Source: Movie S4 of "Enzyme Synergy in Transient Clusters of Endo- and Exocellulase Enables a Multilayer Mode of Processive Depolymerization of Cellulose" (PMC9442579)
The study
The authors use fast atomic force microscopy (AFM, tapping mode, in liquid at 35 °C) to watch cellulases of the fungus Trichoderma reesei on single bacterial cellulose fibres adsorbed on graphite. There are no cells.

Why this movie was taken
It tests purified enzymes instead of the whole cellulase mixture. Cel7A, an exocellulase that cleaves processively from the reducing chain end, is added first and acts alone; Cel7B, an endocellulase that cleaves inside chains, is added later to the same reaction. The image is an AFM height map: dark is low, bright is high, full range 16 nm; colour is height, not fluorescence. Scale bar 100 nm. The graph below plots fibril volume (% of start) against time, magenta for Cel7A alone and green for Cel7A with Cel7B; the axis runs to 200 min. The printed clock (h:min:s) starts at 00:00:00 and reads 01:06:33 at the end, so it probably restarts when Cel7B is added (inferred). The frame interval is not stated for this movie.

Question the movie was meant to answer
How do the fibrils and the material on their surface change over time with Cel7A alone, and does this differ once Cel7B is also present?

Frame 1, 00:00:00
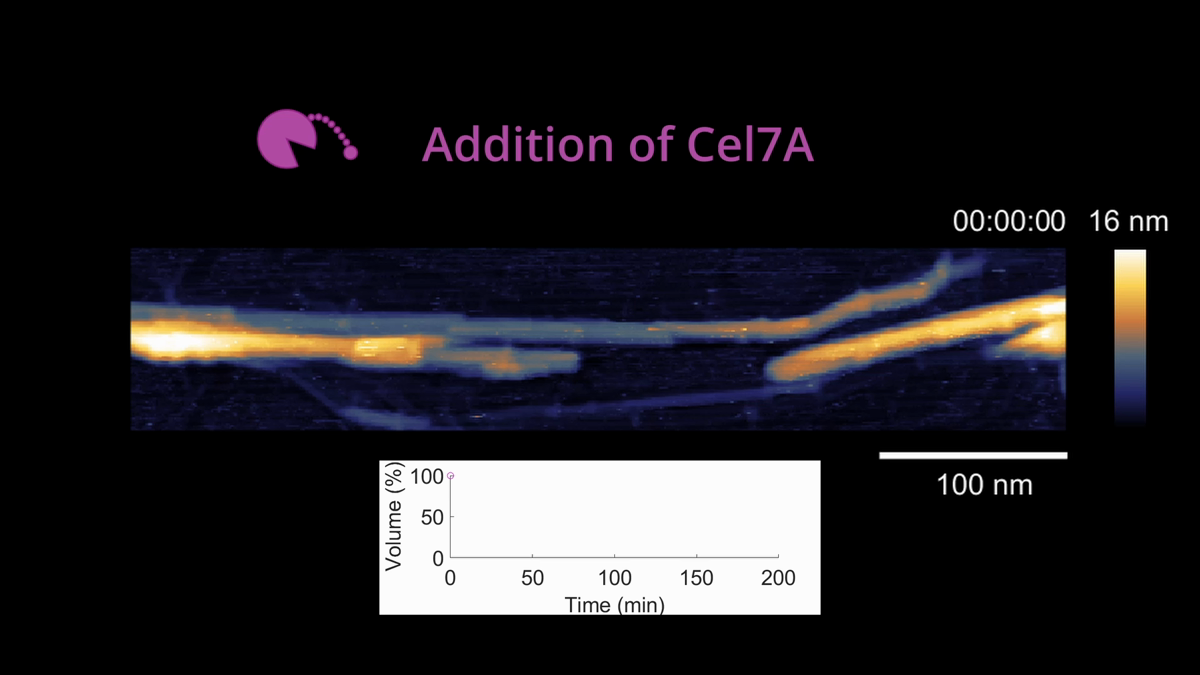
The substrate here is crystalline bacterial cellulose: long β-1,4-glucan chains packed side by side and held by hydrogen bonds and stacking, so few chains are accessible at any moment. From other work, Cel7A binds through a carbohydrate-binding module joined by a flexible linker to a catalytic domain. It threads a reducing chain end into its tunnel and moves along the chain, releasing cellobiose. Cel7B has a more open cleft and cuts within accessible, often less ordered chains, creating new ends. The experiment asks how far Cel7A erodes fibrils alone, and whether Cel7B later changes the rate or removes material that Cel7A leaves behind.

At the start the cellulose is still a set of long, continuous fibrils, and the plot defines this state as 100% volume. Bundles at both sides stand roughly 10 to 16 nm high, while the fibril bridging them is lower, with stepped heights that suggest stacked or laterally associated microfibrils. A very thin strand, only a few nanometres high, lies beneath. Two blunt fibril ends face each other across a gap and could offer chain ends, but their polarity cannot be read from height. Small high spots on the bridging fibril might be bound enzyme or scan noise; one frame cannot distinguish them.

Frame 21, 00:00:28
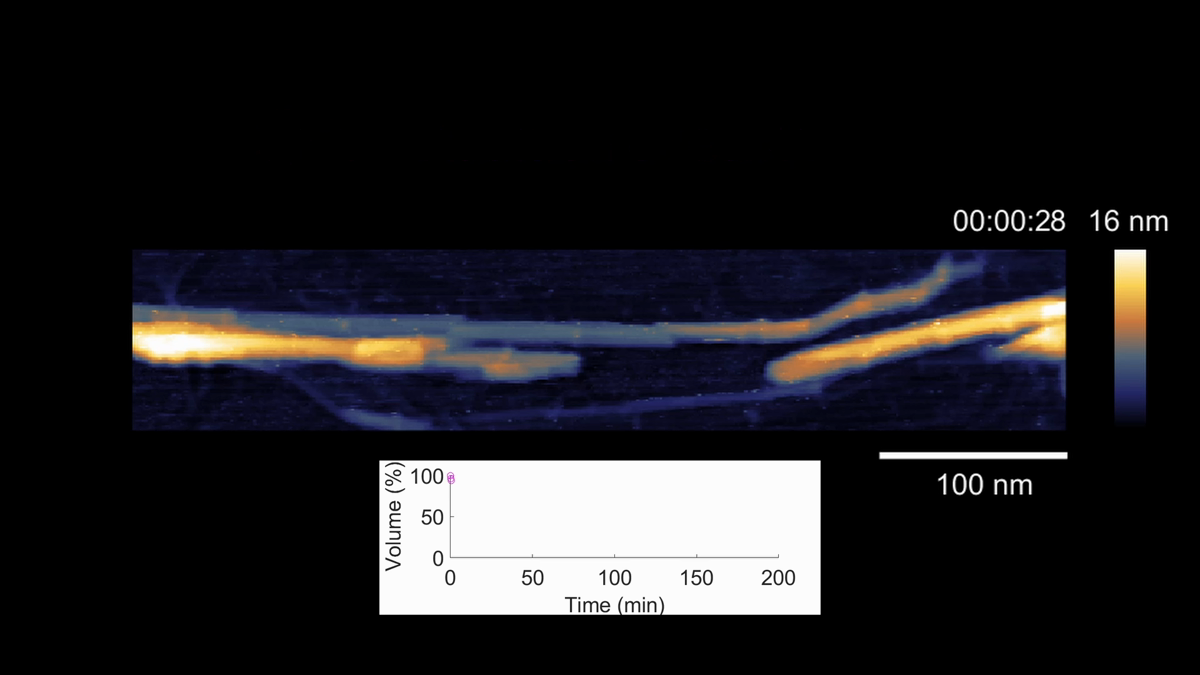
Cel7A has not yet visibly reshaped the cellulose after 28 s. Both blunt ends facing the gap hold their positions, the thick bundles keep their height, and the very thin strand persists. In other work, moving Cel7A averages about 3 to 7 nm per second, but a run covers only about 40 nm and most bound molecules sit still (PMC8390518). Any molecule that started at once could therefore have finished a run by now. But a chain is under 1 nm thick, and a crystalline fibril contains many, so single runs would barely alter its outline.

The bridging fibril offers the only hint of erosion: a faint narrow ridge on its middle stretch is no longer resolved, and its higher segment seems to start about 10–15 nm further along. This could be surface-layer removal, but scan variation could produce it too. The plotted volume dips by only a few percent, which is too little to establish a rate.

The small high spots have mostly shifted or vanished, so they are not fixed cellulose relief. Mobile enzyme and scan noise both remain possible.

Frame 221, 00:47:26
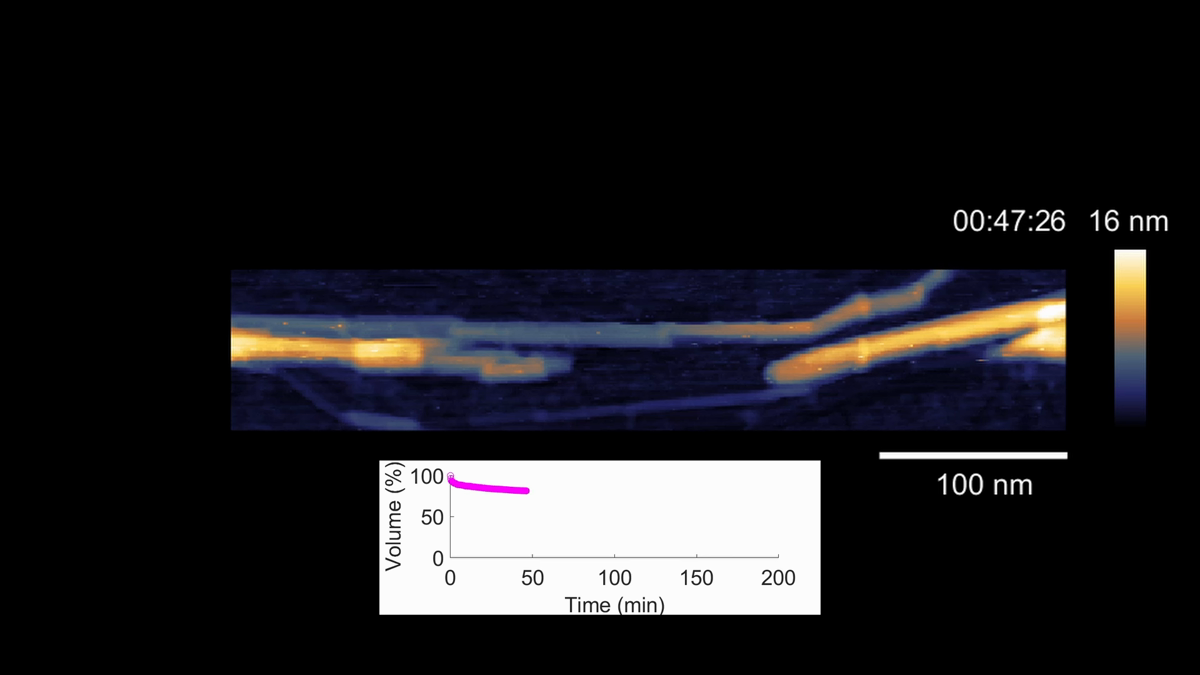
Cel7A is eroding the cellulose, but only slowly. The plot suggests a fast start: it falls about 10% in the first few minutes, then another 8% or so by 47 min, to just above 80%. The fibrils that stay in view throughout do not show that first drop. Their summed height is unchanged, within about 1%, for the first 25 min and only about 4% lower by 47 min. So the fast phase may belong to material outside this shared field or to how the volume was counted, and it cannot safely be read as a burst of Cel7A activity.

The loss comes mostly as gradual thinning, not breakage. The left bundle becomes lower and narrower along its flank, though its thickest end has drifted out of view and was not digested. The left blunt end recedes about 5 nm and lowers at its tip, leaving a sharper raised block behind it. The opposite end, the bridging fibril and its higher step hold position, so the shift suggested at 28 s did not continue. The thin strand also persists, so being thin does not by itself make cellulose easy for Cel7A to attack. Probably few usable chain ends are exposed, or many enzymes stall; the frames cannot tell these apart.

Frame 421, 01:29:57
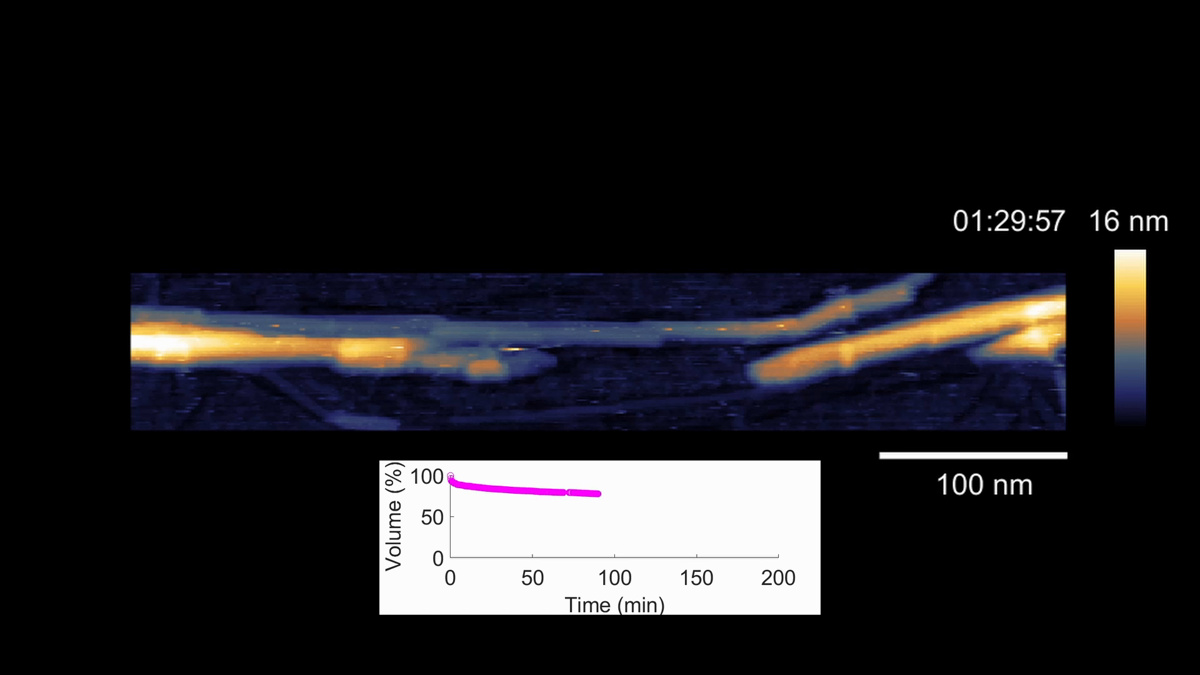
Cel7A is still grinding slowly, and the loss now looks like layer-by-layer peeling: plotted volume falls only about 3–4% in 43 min, to just under 80%. At the left blunt end the raised block shortens by roughly 10–15 nm, while the lower tongue beneath keeps its tip and is exposed along more of its length. That fits Cel7A running along chains of the upper layer and leaving the layer below largely untouched. So little net retreat suggests that starting new runs, or stalling, limits Cel7A more than stepping speed does. These frames cannot separate the two, but single-molecule tracking also points to leaving a static state as the slow step (PMC8390518).

The bridging fibril's higher stretch also lowers, and the thin strand has faded almost to background along its middle, so its earlier persistence was not lasting resistance. The opposite blunt end holds.

Small, low particles, circled by the authors, come and go from about 59 min until 88 min, one to five at a time. Most change place from scan to scan, but one stays beside the bend of the bridging fibril's branch for about 3 min (01:24:42–01:28:02). They could be Cel7A or loosened cellulose; height alone cannot say.

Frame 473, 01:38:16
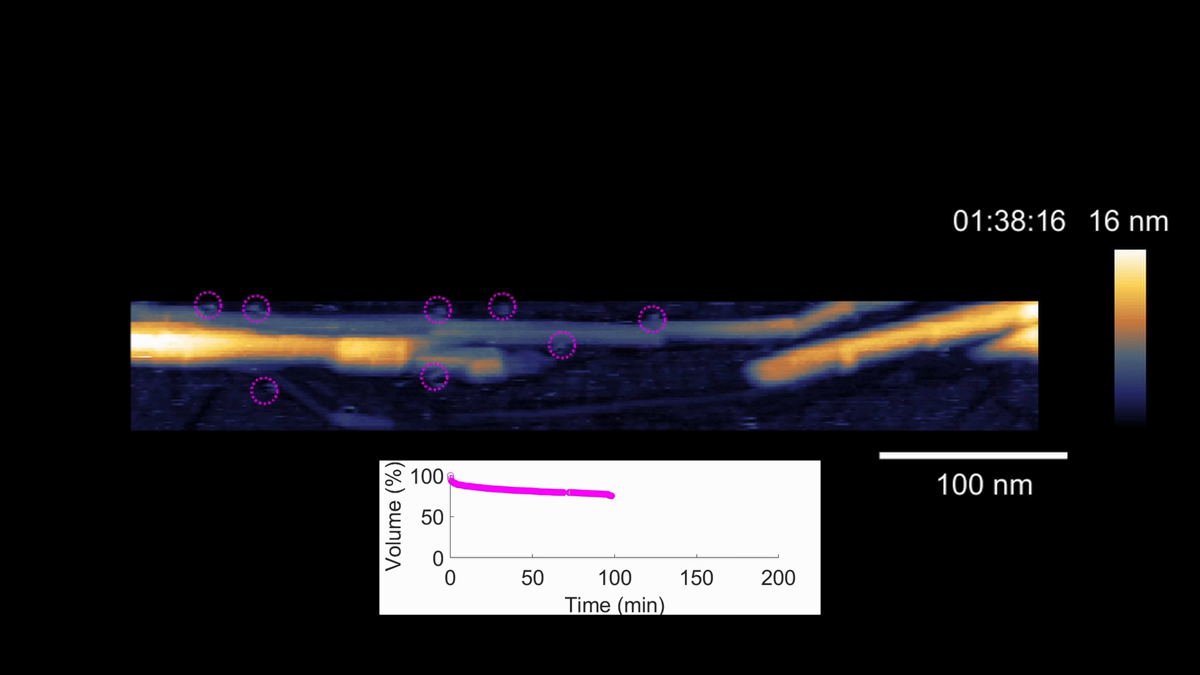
Particles around the fibrils reach a brief peak while Cel7A barely reshapes the cellulose. Zero to three are circled at a time, in changing places, until 01:37; then six are circled at 01:37:47 and eight at 01:38:16. Most lie along fibril edges, near the left blunt end or on the bridging fibril, and one sits on the graphite away from the large fibrils. They could be Cel7A, alone or clustered, or short cellulose pieces loosened by peeling. Such turnover fits loosely held material better than a growing deposit.

The raised block and the opposite blunt end hold position, but the exposed lower tongue thins by about 1 nm, so Cel7A is probably removing that layer too. It was spared only for a time.

Plotted volume creeps down, then dips to about 75% in the last two minutes. The field is also being cropped, losing part of the bridging fibril's branch, so this dip may not mean faster digestion. The curve is still labelled Cel7A alone, so Cel7B cannot be credited.

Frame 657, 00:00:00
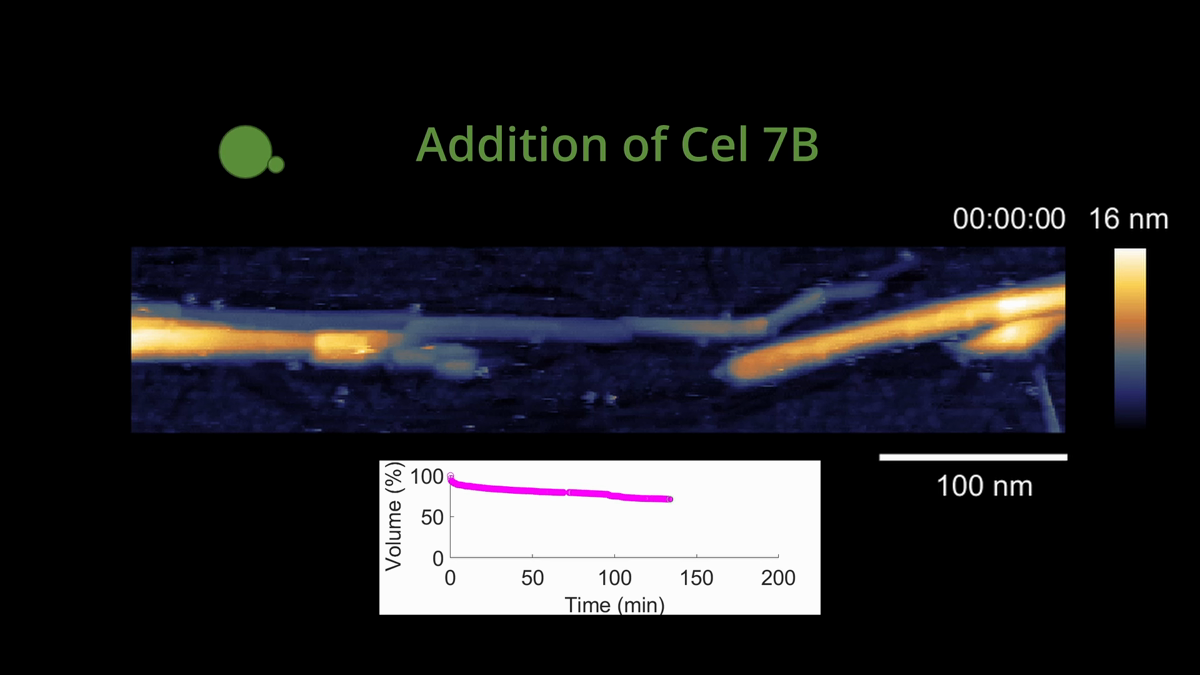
Cel7A alone has come close to a standstill after about 134 min. Plotted volume drops from about 75% to 73% by 110 min, then barely falls to about 71–72%. The fibrils that stay in view have lost even less, about 12% of their starting volume, with almost no change after 107 min.

What loss remains is local. The small raised block behind the left blunt end is itself stripped: it drops about 2 nm within half a minute, by 01:45, and becomes level with the shelf around it. The low tongue ahead persists past two hours and is gone by the restart. The branch's outer stretch has thinned gradually, and its inner stretch drops only after 02:06; a small side bump on the opposite fibril disappears between 02:11 and the restart. The taller block further back on the left bundle (the left raised block from here on) keeps most of its length, and the opposite end holds, so intact crystalline surface probably offers Cel7A few usable chain ends.

Particles keep coming and going, up to seven circled at once, without building up. One kind of deposit returns repeatedly in front of the opposite blunt end from about 01:57, forming a low lip, without moving that end. The clock has restarted with Cel7B's addition. Clustered particles dot the graphite; they could be enzyme or cellulose fragments, and Cel7B's effect cannot yet be judged.

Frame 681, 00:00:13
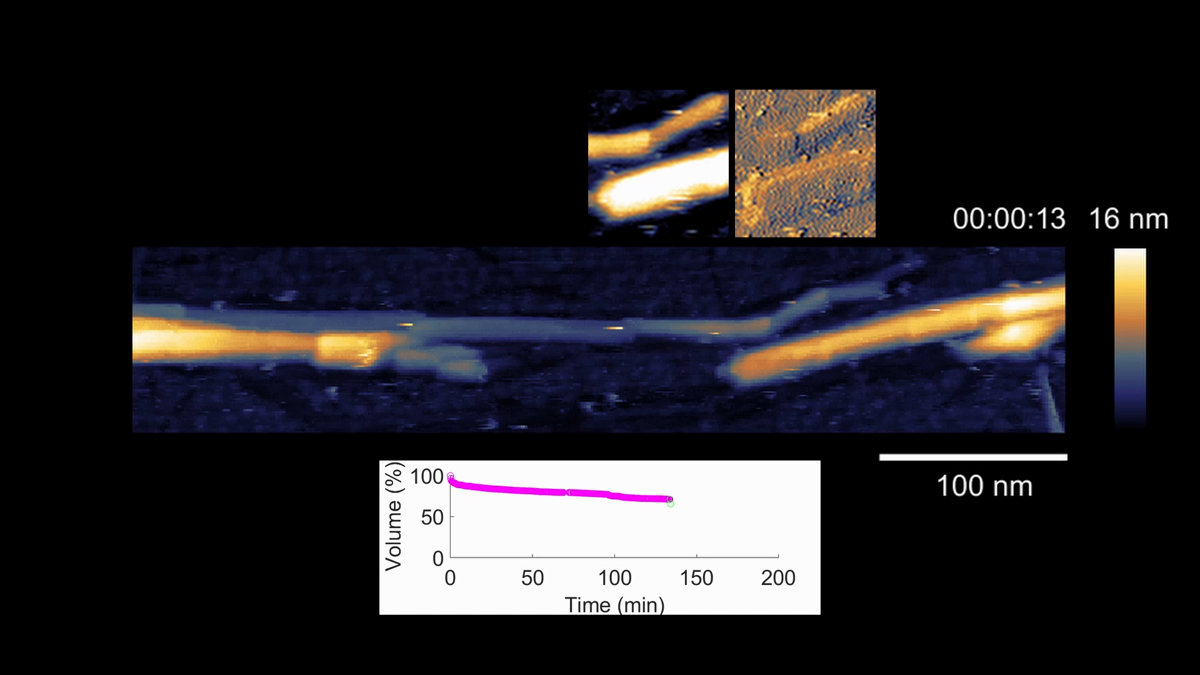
Cel7B has not visibly cut or shortened the fibrils 13 s into its part of the reaction. The left raised block, the low shelf beyond it, the bridging fibril with its branch and the opposite blunt end all keep nearly the same outline, and no new gap appears. That is expected so early: an internal cut breaks one chain among many, so its effect would show only as Cel7A uses the new ends.

The first volume point with both enzymes falls near 66%, below about 71% for Cel7A alone. A slight lowering at the end of the bridging fibril's higher stretch may contribute, but one point cannot separate digestion from a measurement offset.

Small bumps beside the bridging fibril have disappeared, so they were probably loosely held enzyme or cellulose. Some clusters persist on the graphite. New bright spots on the fibrils could be mobile enzyme, but their one-line streaks equally suggest scan noise.

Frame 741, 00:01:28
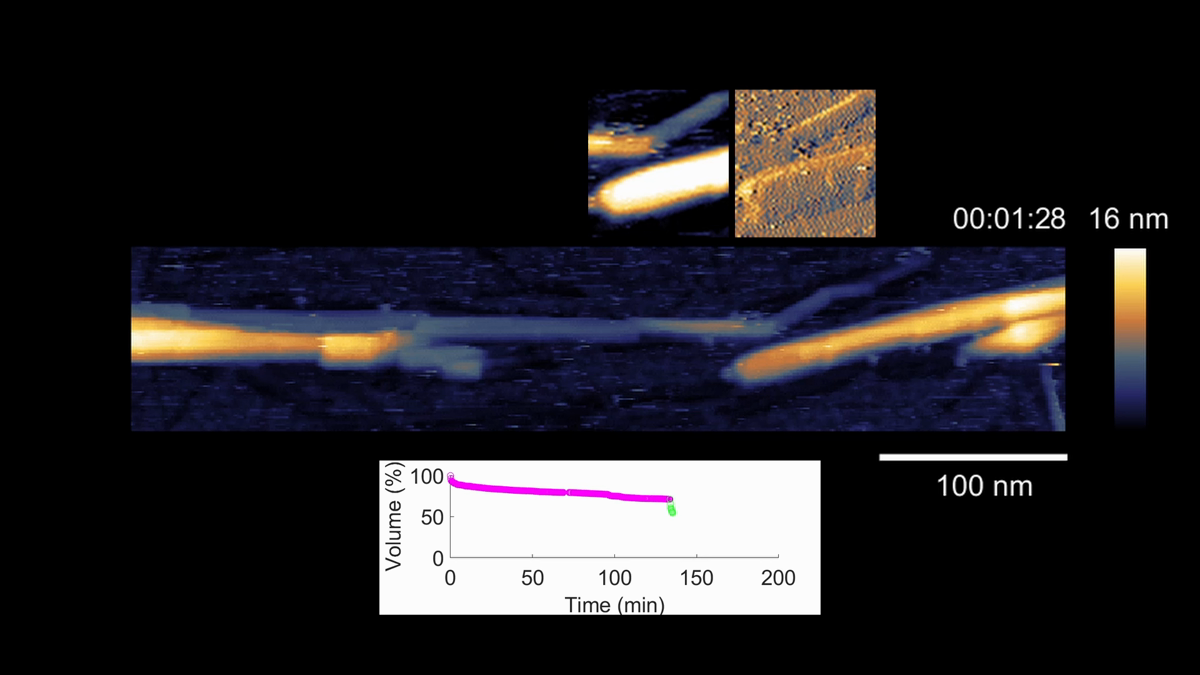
Adding Cel7B has sped up cellulose loss: the plotted volume falls from about 66% to 55% in 75 s, after Cel7A alone had nearly stalled. The fibrils in view show a smaller loss, about 3% of their starting volume, but that still exceeds what Cel7A alone removed in the previous 25 min.

The clearest visible loss is on the bridging fibril's branch. Its outer, kinked part loses nearly half its height by 01:16. Its inner part then drops about 1 nm to a lower, even height by 01:28, as the end of the higher stretch beside the junction also lowers. The path beneath stays continuous, so an upper layer was lost without severing the fibril. Probably Cel7B cuts accessible chains near the bend and many Cel7A molecules run from the new ends; roughly 35 nm lost within 12 s fits Cel7A speeds from other work (PMC8390518). A cut-loose microfibril could also have detached.

Small bumps crowd the junction before it lowers, but could be enzyme or loosened cellulose. The thick bundles and opposite blunt end largely hold.

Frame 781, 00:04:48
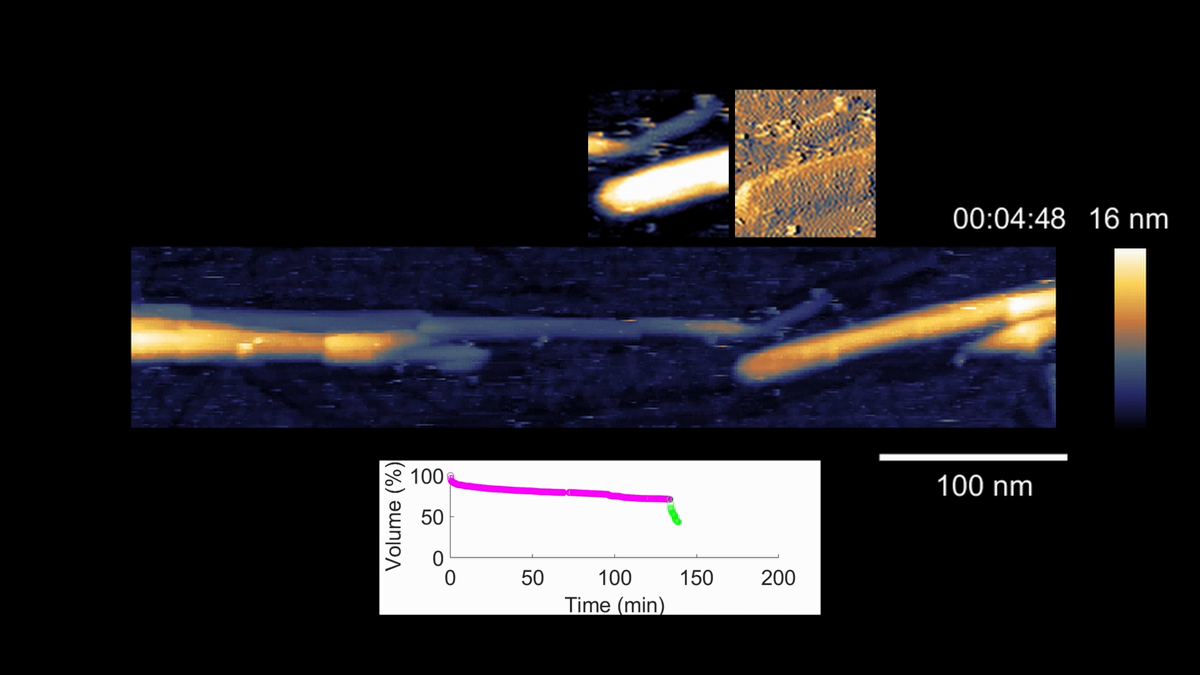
The two enzymes together have now almost removed the branch beyond its bend. Its outer arm fades until, by 02:56, only a faint trace continues past a new blunt end, while the inner arm survives and then retreats little. Probably Cel7B cut accessible chains at the strained bend and Cel7A ran from the new ends. Detachment of a loosened piece is also possible.

Small bumps cling to this new end from 02:56 to 04:48, and others come and go at the junction. They could be enzyme gathered where chains are exposed, or frayed cellulose. The junction lowers without clearly separating.

The low lip in front of the opposite blunt end is gone by 01:41 and does not return. It had already vanished and reappeared in the first 90 s, so it was probably reversibly held enzyme or fragments, not part of the fibril; the end itself holds. The left low shelf sinks. Plotted volume falls from about 55% to 43%, slower than in the first 75 s but far faster than with Cel7A alone. The fibrils in view lose only about 8% of their starting volume, so the plot overstates the loss although it shows the acceleration correctly.

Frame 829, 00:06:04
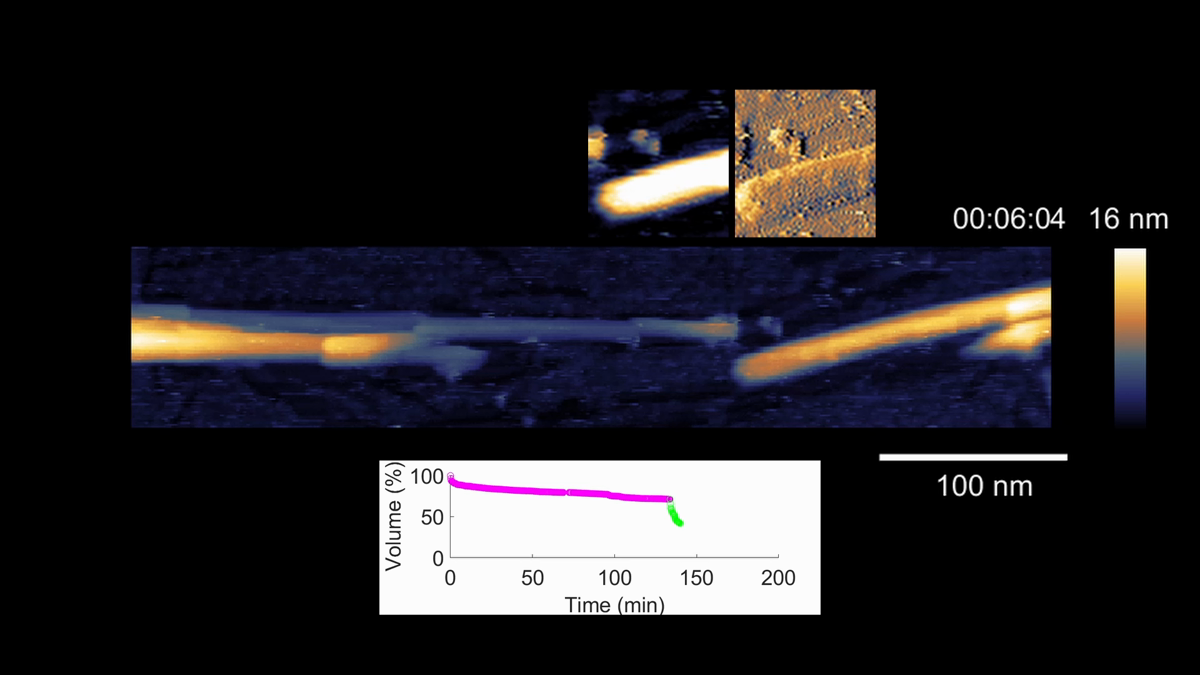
Cel7A and Cel7B have now severed the branch at its junction and removed almost all of what remained, so the bridging fibril stops at a new blunt end. The inner arm, roughly 40–50 nm long, stays continuous until 05:13. By 05:26 its base has broken into a crowd of small bumps, with more at its free tip and a smooth stretch between, and by 05:39 the arm is essentially gone. Its apparent stability was therefore only a pause. Probably Cel7B cuts built up at the bent junction until Cel7A had enough chain ends to clear the thin strand within seconds, though part may have detached.

Small bumps then stand on the new end, and a separate cluster occupies the gap at 06:04. They could be gathered enzyme or remnant cellulose.

Plotted volume slips only from about 43% to 42%, so this arm held little material. The thick bundles and opposite blunt end hold, probably because their tightly packed chains are harder to reach.

